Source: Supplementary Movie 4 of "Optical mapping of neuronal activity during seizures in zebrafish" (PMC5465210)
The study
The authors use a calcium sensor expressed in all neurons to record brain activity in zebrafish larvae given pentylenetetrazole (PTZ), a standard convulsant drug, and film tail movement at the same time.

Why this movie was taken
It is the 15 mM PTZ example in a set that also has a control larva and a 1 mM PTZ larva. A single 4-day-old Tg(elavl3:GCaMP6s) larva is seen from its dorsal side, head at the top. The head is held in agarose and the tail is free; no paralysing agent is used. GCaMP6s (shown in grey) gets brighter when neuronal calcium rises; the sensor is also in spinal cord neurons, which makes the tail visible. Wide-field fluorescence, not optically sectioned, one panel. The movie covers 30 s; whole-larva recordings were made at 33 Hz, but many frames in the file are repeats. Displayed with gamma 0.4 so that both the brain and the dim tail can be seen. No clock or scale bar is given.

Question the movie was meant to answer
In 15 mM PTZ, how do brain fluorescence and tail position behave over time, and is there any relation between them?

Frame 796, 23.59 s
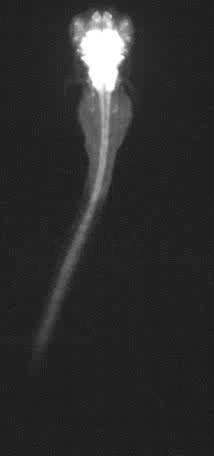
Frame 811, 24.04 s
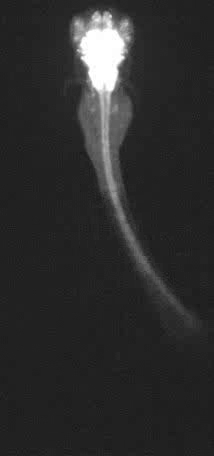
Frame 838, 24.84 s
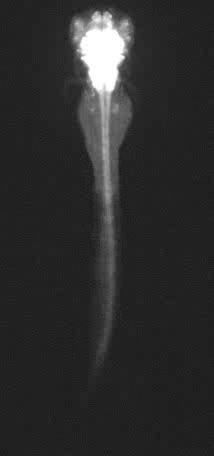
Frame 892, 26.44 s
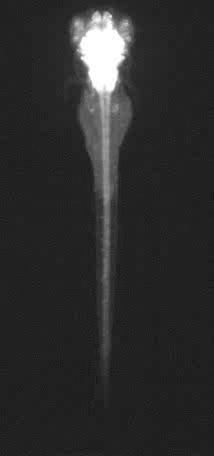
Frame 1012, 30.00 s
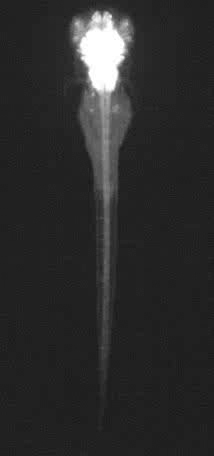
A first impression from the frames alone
Cord calcium falls and movement stops while brain fluorescence stays high. Seen in frames: the tail lies still from about 26.5 s and the cord stripes lose about a fifth of their brightness, while midbrain and hindbrain remain at the display limit and the forebrain stays high. Episodes one and two ended differently, with brain calcium falling as the tail rested. Inference: descending drive may fail first, through depolarisation block, fatigue or inhibition of reticulospinal neurons, leaving an active or calcium-loaded brain disconnected from movement. Behavioural stillness would then be a poor sign that the brain seizure has ended.

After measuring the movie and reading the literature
Spinal cord quiets before brain after one seizure
At the end of the one very large drug-induced seizure in this clip, spinal cord calcium began falling before the zebrafish larva's tail went still, while midbrain and hindbrain calcium stayed within about 6% of their plateau and forebrain calcium kept rising for the last four seconds; none of the smaller seizures in a longer movie ended with the brain held up like this.

What cannot be tested comes first: the clip ends before the brain falls, the brain core is clipped, and neither spiking nor motor nerve output was recorded. The observation holds, for one convulsion; its cause is open.

A larva in 15 mM PTZ has two small episodes and then one long convulsion. I read the unsaturated rim of the brain and the glow around the head, both of which show brain decay in Movie 1. The cord, measured in the part held near the head and corrected for its flanks, peaks at 22.4 s while the tail is thrashing. The tail is still from about 26.5 s. After 26 s the cord loses 9% of its excess per second. By 29.7 s midbrain keeps 96%, hindbrain 94-97%, cord 66%, and forebrain has gained 16%. Tissue beside the cord changes little, so bleaching and focus do not explain it. Midbrain and hindbrain do drift down slowly.

This ending is not typical. In Movie 1, at the same dose, 0 of 32 events hold the midbrain near peak four seconds after stillness; the highest is 73%. In its five largest convulsions the cord reaches 80% of peak before the midbrain each time, but by 0.3-1.4 s, less than the 1.75 s sampling, and the forebrain is not last. The printed example in Fig. 3f also falls promptly. Movie 4's event is bigger, and Fig. 5c,f contains several loops of that size, coloured 'no tail movement', with medulla near maximum and telencephalon rising. So the brain half is already plotted, for one larva, while the text stresses a link between activity and movement. Figs 2-5, S2 and S5 show no cord trace.

My reading, at about even odds, is a staggered ending: cord activity wanes first while the forebrain is recruited late, as in eaat2a mutants where forebrain rises as hindbrain declines. Slow calcium clearance alone is a serious rival; Fig. S5 shows field bursts that look briefer than their calcium peaks, though it does not readily explain a rising forebrain. Failure of descending drive is possible but untested, and the cord's three-second head start over the tail fits an early decline within the cord equally well. A later study that included spinal cord found ictal decay times not significantly different between regions, which argues against a general rule.

What remains new is a single cord trace that starts down before movement stops. The authors' raw 33 Hz recordings of the large Fig. 5c loops could test it directly.

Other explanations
(1) Slow clearance or indicator ceiling alone: brain firing ends with movement and calcium stays high. About 30%. For: Fig. S5 shows tectal ictal field bursts that look briefer than the calcium peaks (by eye); slow rim decline has begun; GCaMP6s is slow. Against: forebrain rises during stillness; cord had similar dF/F0 (5.7) yet fell; Movie 1 brain falls to 30-56% of peak (midbrain) within 4 s after its four largest events; the paper claims no saturation of raw data.
(2) Descending drive fails (depolarisation block, fatigue, inhibition) while hindbrain stays active: about 15%, untested. For: hindbrain nearly flat while cord falls. Against: the tail kept thrashing for about 3 s after the cord began to fall; calcium cannot separate block from firing.
(3) Display saturation hiding an equal brain fall: about 3%. Rim and halo would show it.
(4) Bleaching, focus or posture change: about 2%. Flank nearly stable and the held rostral cord falls.

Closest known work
Nearest: PMC5465210 (source, opened), Fig. 5c,f: high medulla calcium and rising telencephalon without tail movement in 15 mM PTZ, one larva. Left as new: the cord trace, its fall before movement stops, and the time order, in one event.
PMC9514119 (opened, passages): eaat2a mutants, forebrain signal rises while hindbrain declines. Same: late forebrain. Different: genetic model, hindbrain falls, no timing against the end of movement in the passages read.
PMC9139036 (opened, passages): two-photon PTZ imaging with spinal cord among ten regions; ictal decay time (median 15.1 s) not significantly different between regions, which speaks against a general early cord decay; rostral/caudal postictal split; no simultaneous tail record in passages read.
PMC6424556 (opened, passages): paralysed larvae, PTZ, anterior-to-posterior onset; no movement.
PMC13550772 (opened, passages): weaker Mauthner responses 40-75 min after PTZ seizures; different time scale.
PMC3544809, PMC8044138: not opened, search text only.

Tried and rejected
Saturation, bleaching/focus and frozen frames as causes. 
Counts against: Movie 1 plateau 0 of 32. Four seconds after stop the cord is lower than midbrain in 21 of 32 events, higher in 10, tied in 1 (some windows include a new event), though lowest of cord, mid and hind in all 4 of the largest with a scored stop. Forebrain-last order not repeated in Movie 1. Size does not predict plateau (r = 0.16). Cord-first in the small Movie 4 episodes in 1 of 2. 
Movie 7/8: caudal end of the head reaches half-decay first (frames 72 vs 79-82; 75 vs 84 under curarine), but that signal is stepped by compression, undershoots baseline, and frame timing is unknown; given no weight. Movie 3: no large convulsion. 
Withdrawn from my earlier draft: 'caudal-to-rostral order', since midbrain peaked before hindbrain.

